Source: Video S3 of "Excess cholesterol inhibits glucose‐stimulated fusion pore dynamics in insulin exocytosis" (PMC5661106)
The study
The authors use TIRF microscopy, which lights only about the lowest 100 nm of the cell, to film single insulin granules fusing with the plasma membrane in cultured MIN6 insulinoma (beta) cells, and test what changing cell cholesterol does to fusion.

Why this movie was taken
It shows cholesterol-overloaded cells (the protocol is 5 mM soluble cholesterol, 30 min, 37°C) stimulated with 20 mM glucose. Cells express VAMP2-pHluorin, a granule membrane protein with a pH-sensitive GFP inside the granule: dark in the acidic granule, bright when a fusion pore opens to the neutral medium. Signal can fade by spreading in the membrane, by re-acidification, or by leaving the lit layer. Single grey channel, one panel, no printed clock or scale bar. Collected at 5 Hz, shown at 60 frames per second, highly compressed; many frames look duplicated, so real time per file frame is unsure. The moment of glucose addition is not marked. Original pixels were about 189 nm; whether the file keeps this is unsure.

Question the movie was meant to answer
After glucose, where do pHluorin signals appear in these cells, and what are their shape, size and duration?

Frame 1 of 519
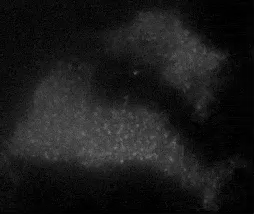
Two or more MIN6 beta cells rest on the glass, and TIRF shows only their adherent membrane and the thin layer of cytoplasm above it. In beta cells generally, glucose metabolism raises ATP, closes KATP channels and depolarises the membrane. Calcium then enters, and VAMP2 on docked granules zippers with syntaxin-1A and SNAP-25 to open a fusion pore. Protons escape through the pore, so the pHluorin inside the granule should light up abruptly. The experiment asks how excess cholesterol alters this step; cholesterol could plausibly act through SNARE clustering, membrane bending or stiffness, or pore stability.

For now the cells show a standing baseline and no recognisable fusion burst. The dim haze filling each footprint is probably VAMP2-pHluorin already in the neutral-facing plasma membrane, plus some from neutral compartments nearby. The larger cell area also carries many faint, fine puncta, densest in its central part and along its lower margin. These may be surface VAMP2 clusters, endocytic vesicles or poorly acidified granules; properly acidic granules should be nearly invisible. A lone spot in the gap between the cells may be on a thin process or on membrane left on the glass. A single frame cannot separate new fusion from lasting signal, nor tell whether glucose has arrived.

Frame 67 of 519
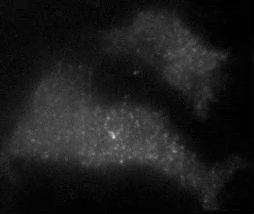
The larger cell now probably exposes granule VAMP2 to neutral pH at three sites, the first clear fusion events. Each rises from an unremarkable baseline within one or two frames, as expected when a pore opens and protons escape. Two widely separated sites, one near the margin toward the tapering end and one in the central, punctate region, open together at frames 43 to 44. A shared calcium rise would explain that, but so would chance. The third, a round spot close to the central one, opens near frame 57.

The two round spots lose roughly 40% of their added signal over about 20 frames, fitting single granules whose VAMP2 spreads into the plasma membrane or is re-acidified. The central site instead opens as a hook two to three times as long as those spots. It straightens into a bar yet loses little more than a tenth of its brightness.

Freely diffusing VAMP2 should blur into a round halo, so this membrane probably stays confined: fused granules joined together, or granule membrane left as a tubule. Excess cholesterol might favour either by altering curvature or fusion. A neutral endosomal tubule moving into the TIRF layer remains possible. No site proves that glucose has acted, as its addition is unmarked.

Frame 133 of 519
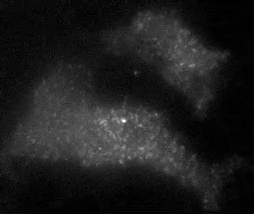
Both cells now expose granule VAMP2 repeatedly, and new sites light about four times as often as before in the punctate region and in the smaller cell. Glucose-driven calcium entry would explain this, though spontaneous fusion is not excluded. The haze over both also rises by roughly 15%, as expected if delivered VAMP2 remains in the plasma membrane. Sites cluster in the punctate region, perhaps where docked granules or SNAREs concentrate.

The sites behave differently. Some round spots halve within about ten frames, while a rod near the gap-facing margin, already elongated when it lights, lasts more than thirty. Another bright point stretches gradually along one side as its peak falls, which suggests VAMP2 moving from one opened granule along confined or tubulated membrane. Further points then light abruptly close by, two of them side by side without the first dimming, so the resulting patch of short streaks is partly a cluster of separate fusions.

In the smaller cell, a point lit near frame 93 fades slowly, then brightens on its flank within two or three frames near 123 and becomes a bar. The added signal favours a second fusion onto or beside the first, rather than spread alone.

The earlier hooked signal has faded into a faint, broken line, consistent with slow dispersal, re-acidification or retrieval. The larger cell has just lit a new, very bright compact site, probably a fresh fusion.

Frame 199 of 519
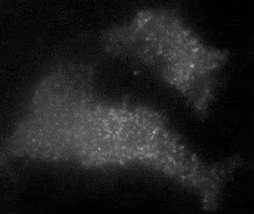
Exocytosis continues in both cells, and the smaller cell is now the more active. It first lights a spot near its margin facing the gap, and the same place lights abruptly again about 17 frames later while still dimming. That suggests a reused release site or a granule whose pore reopened.

Two adjacent spots a little further in open in the same frame, then blur into an elongated patch. One halves within about 25 frames while the other hardly dims, so they probably do not share one freely mixing membrane. Neighbouring granules fusing at a shared hot spot, where calcium channels or SNAREs may be concentrated, fits best; compound fusion is possible, but no connection between granules is resolved.

The larger cell's very bright site keeps its position while dimming and blurring into the background, which fits VAMP2 slowly leaving one opened granule, with re-acidification possibly contributing. Further toward the tapering end, a short slanted rod appears and lasts tens of frames, another sign of confined membrane. The punctate region lights fewer new sites than before.

Late on, the smaller cell lights two more compact sites, one where its earlier bar had faded. That may again mean reuse of a release site, or reopening of retained granule membrane.

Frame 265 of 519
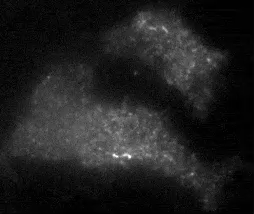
The larger cell now opens granule membrane to neutral pH along its lower margin and keeps it there. A bright arc, about four to five round-spot widths long, lights along its whole length within two frames. It draws in by about a third over the next fifty frames, yet its total signal barely changes. VAMP2 is therefore neither escaping freely nor being quickly re-acidified; it is probably gathered within confined membrane, as joined granules or a tubule that shortens, with limited exit into the plasma membrane.

At the end, a second bright segment, itself about two spots long, lights within one frame beside the arc, which does not dim in exchange. That favours added VAMP2 from another fusion over redistribution, and fits sequential compound exocytosis, where a granule fuses onto one already open. Independent fusion at a neighbouring site remains possible, since no continuous link is clearly resolved.

The smaller cell lights two short streaks side by side within a frame or two of each other, which persist with modest dimming, while a compact spot nearer its centre is brief. Toward the larger cell's tapering end, a point becomes a dimmer bar, again suggesting local VAMP2 spread. The haze keeps rising in both cells, consistent with continued VAMP2 delivery.

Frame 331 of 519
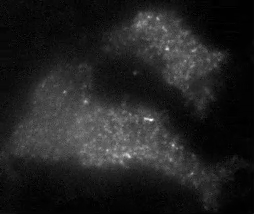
Both cells probably keep fusing granules, and membrane from different fusions now follows different fates. Along the larger cell's lower margin, the segment that lit last fades first, while the older arc dims slowly and shrinks to a short bar. If the two shared one continuous membrane, VAMP2 and pH should tend to equalise, so this weakens my earlier compound-exocytosis reading and favours neighbouring, separate fusions.

The larger cell's margin facing the gap gives a better candidate. One lobe of a rod lights at frames 298 to 299 and the adjoining lobe about one frame later, so the rod reaches its full length, about four round spots, almost at once. Its two ends then trade brightness: the first dims as the second strengthens, and later partly recovers as the second begins to fall, with little change in the total. Two granules opening in quick succession and sharing membrane would fit, as would one tubule opening and shifting slightly in the TIRF layer.

Elsewhere, fusion looks more conventional: compact spots light toward the tapering end and in the smaller cell, the former dimming over tens of frames. Near the end, two points light in the same frame in the larger cell's smooth, previously almost silent region. Release is therefore not confined to the punctate zone.

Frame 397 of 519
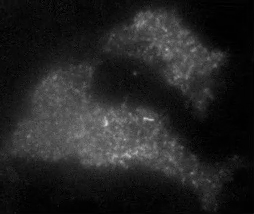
The smooth region now begins sustained release. After almost no activity early on, it lights about 20 compact spots in this interval, several of them within a few frames near 345, mostly toward its gap-facing end. They rise abruptly, stay in place and fade over roughly ten to twenty frames, as single-granule fusions should, while mobile neutral vesicles would wander. Its haze rises faster at the same time, by about 10%, while haze over the punctate region and smaller cell is nearly level. Locally delivered VAMP2 explains this better than a focus or illumination change.

Such an independent, late start suggests that the smooth region is a separate, adjoining cell, although no border is resolved. Beta cells are known to differ in their delay after glucose (PMC6624746).

Where the smooth and punctate regions meet, a bent signal lights along its whole length within two frames, then dims slowly, its end nearer the gap fading first. That fits a tubulated or multi-granule structure whose VAMP2 escapes slowly. I cannot tell whether one granule or several supplied the membrane.

The rod by the gap-facing margin keeps its length and dims along its whole extent, compatible with one shared compartment, though two neighbours could fade alike. The smaller cell lights fewer and weaker sites, which need not mean that glucose drive has ended.

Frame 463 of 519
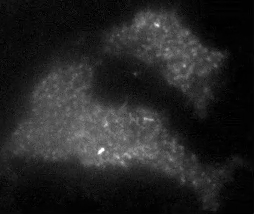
All regions are still fusing granules, though less often. The smaller cell's slower spell was only a lull: near its edge away from the gap it lights a compact spot at about frame 435 that stays bright and ends slightly elongated, suggesting VAMP2 leaves this membrane slowly.

The larger cell then opens a very bright short rod near its lower margin at frames 457 to 458. One end lights first and strongest, with the rest joined to it from the start. The rod then lengthens by about a quarter within five frames, without a second separate point lighting. Gradual growth suggests VAMP2 spreading along a tubule from one opening, although granules too close to resolve, opening in quick succession, could look the same.

Older membrane empties or re-acidifies at different rates. The bent signal shrinks to a dim spot, while the rod by the gap-facing margin keeps its length and dims only slowly, so confinement varies between sites.

The smooth region keeps releasing at a lower rate: a short streak lights near the gap around 427 and fades over tens of frames, and a few compact spots follow. Its haze continues to rise, consistent with further VAMP2 delivery there.

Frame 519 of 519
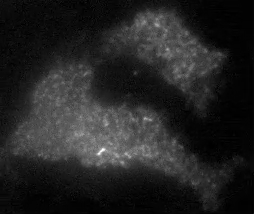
Fusion slows as the movie ends, and the cells mostly hold or clear granule membrane that is already open. The larger cell's very bright rod near its lower margin first grows further, by about another quarter, to nearly four round-spot widths by frame 480. Its ends fill in gradually and it takes on a slight kink while its core dims. It then keeps that length while narrowing and dimming modestly. This fits VAMP2 spreading along an elongating tubule, or along granules joined end to end, with slow exit and a lumen that stays near neutral; some narrowing may just be loss of display saturation.

The gap-facing rod fades further and shortens a little, and the smaller cell's compact spot loses about half of its excess signal. The general haze holds, so bleaching alone is an unlikely cause; escape, re-acidification or retrieval is more probable. Late on, a weak short streak appears in the smooth region beside the gap, perhaps one more fusion.

Across the movie, these cholesterol-loaded cells show round spots alongside long-lived, elongated signals, consistent with confined or joined granule membrane. Without control cells, this movie alone cannot attribute that to cholesterol.

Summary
In beta cells, glucose metabolism closes KATP channels, calcium enters, and SNAREs fuse docked granules. The fusion pore neutralises the granule, so VAMP2-pHluorin lights up. At frame 1 the cells show only haze and faint puncta. By 67 the larger cell's punctate region probably has its first clear fusions, two round spots and a long hook. By 133 it and the smaller cell light repeatedly, and the smaller cell leads by 199. At 265 the lower margin holds a bright arc, with a second segment newly lit beside it. The segment fades first by 331, favouring separate fusions, while a two-lobed rod opens near the gap around 299. Between 331 and 397 the smooth region starts its own burst of compact fusions and a bent signal appears beside it. A very bright rod opens near 458, lengthens, and lasts to 519 as fusion slows. No frames repeat and most onsets take one or two frames, so each frame may be one 0.2 s exposure (about 104 s in all), but this is unconfirmed.

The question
Signals arise in the punctate region, lower and gap-facing margins, the smaller cell and, later, the smooth region. Most are compact spots; roughly a tenth of the detected onsets are arcs, rods or bent signals more than twice as long as wide, up to four or five spot widths. If the file keeps 189 nm pixels, spots are about 0.5 µm and the longest signals about 2.5 µm. Typical signals halve in about 20 frames (about 4 s at 0.2 s each), but the arc lasts over 125 frames and the gap-facing rod about 220, to the end. In the study's movie of cells without stated cholesterol treatment (Video S1), 25 onsets found the same way include none so elongated, and the brightest mostly spread into round halos within about ten frames. That fits a cholesterol effect on membrane confinement, but it is one movie per condition with different compression. Glucose addition is unmarked, and joined granules cannot be distinguished from tubules.

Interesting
First, haze rises by about 40 to 50% over the punctate region, smaller cell and smooth region, each mainly when that region is fusing, while the lone gap spot does not brighten; the Video S1 haze rises only about 4%. VAMP2 delivery probably outpaces retrieval. Confidence is moderate: the staggered timing argues against focus or illumination, but local adhesion could contribute. Brief acid quenching would measure surface VAMP2, and an endocytosis block would test retrieval.

Second, some elongated signals gain membrane signal in steps while others stretch smoothly. The smaller cell's bar brightens abruptly near 123 and the gap-facing rod adds a lobe one frame after the first, suggesting a second granule; its ends then trade brightness, as in a shared compartment. The last rod instead lengthens gradually, like a tubule. Confidence is low to moderate; tubule movement also fits. A fluid-phase dye with super-resolution imaging or correlative electron microscopy could test continuity.

Third, the smooth region is nearly silent until about 300, then lights about 20 sites between 331 and 397 as the other regions slow. It is probably a neighbouring cell with a longer delay, and beta cells are known to differ in delay (PMC6624746). Confidence is moderate, since no border is resolved; membrane staining and calcium imaging would test it.

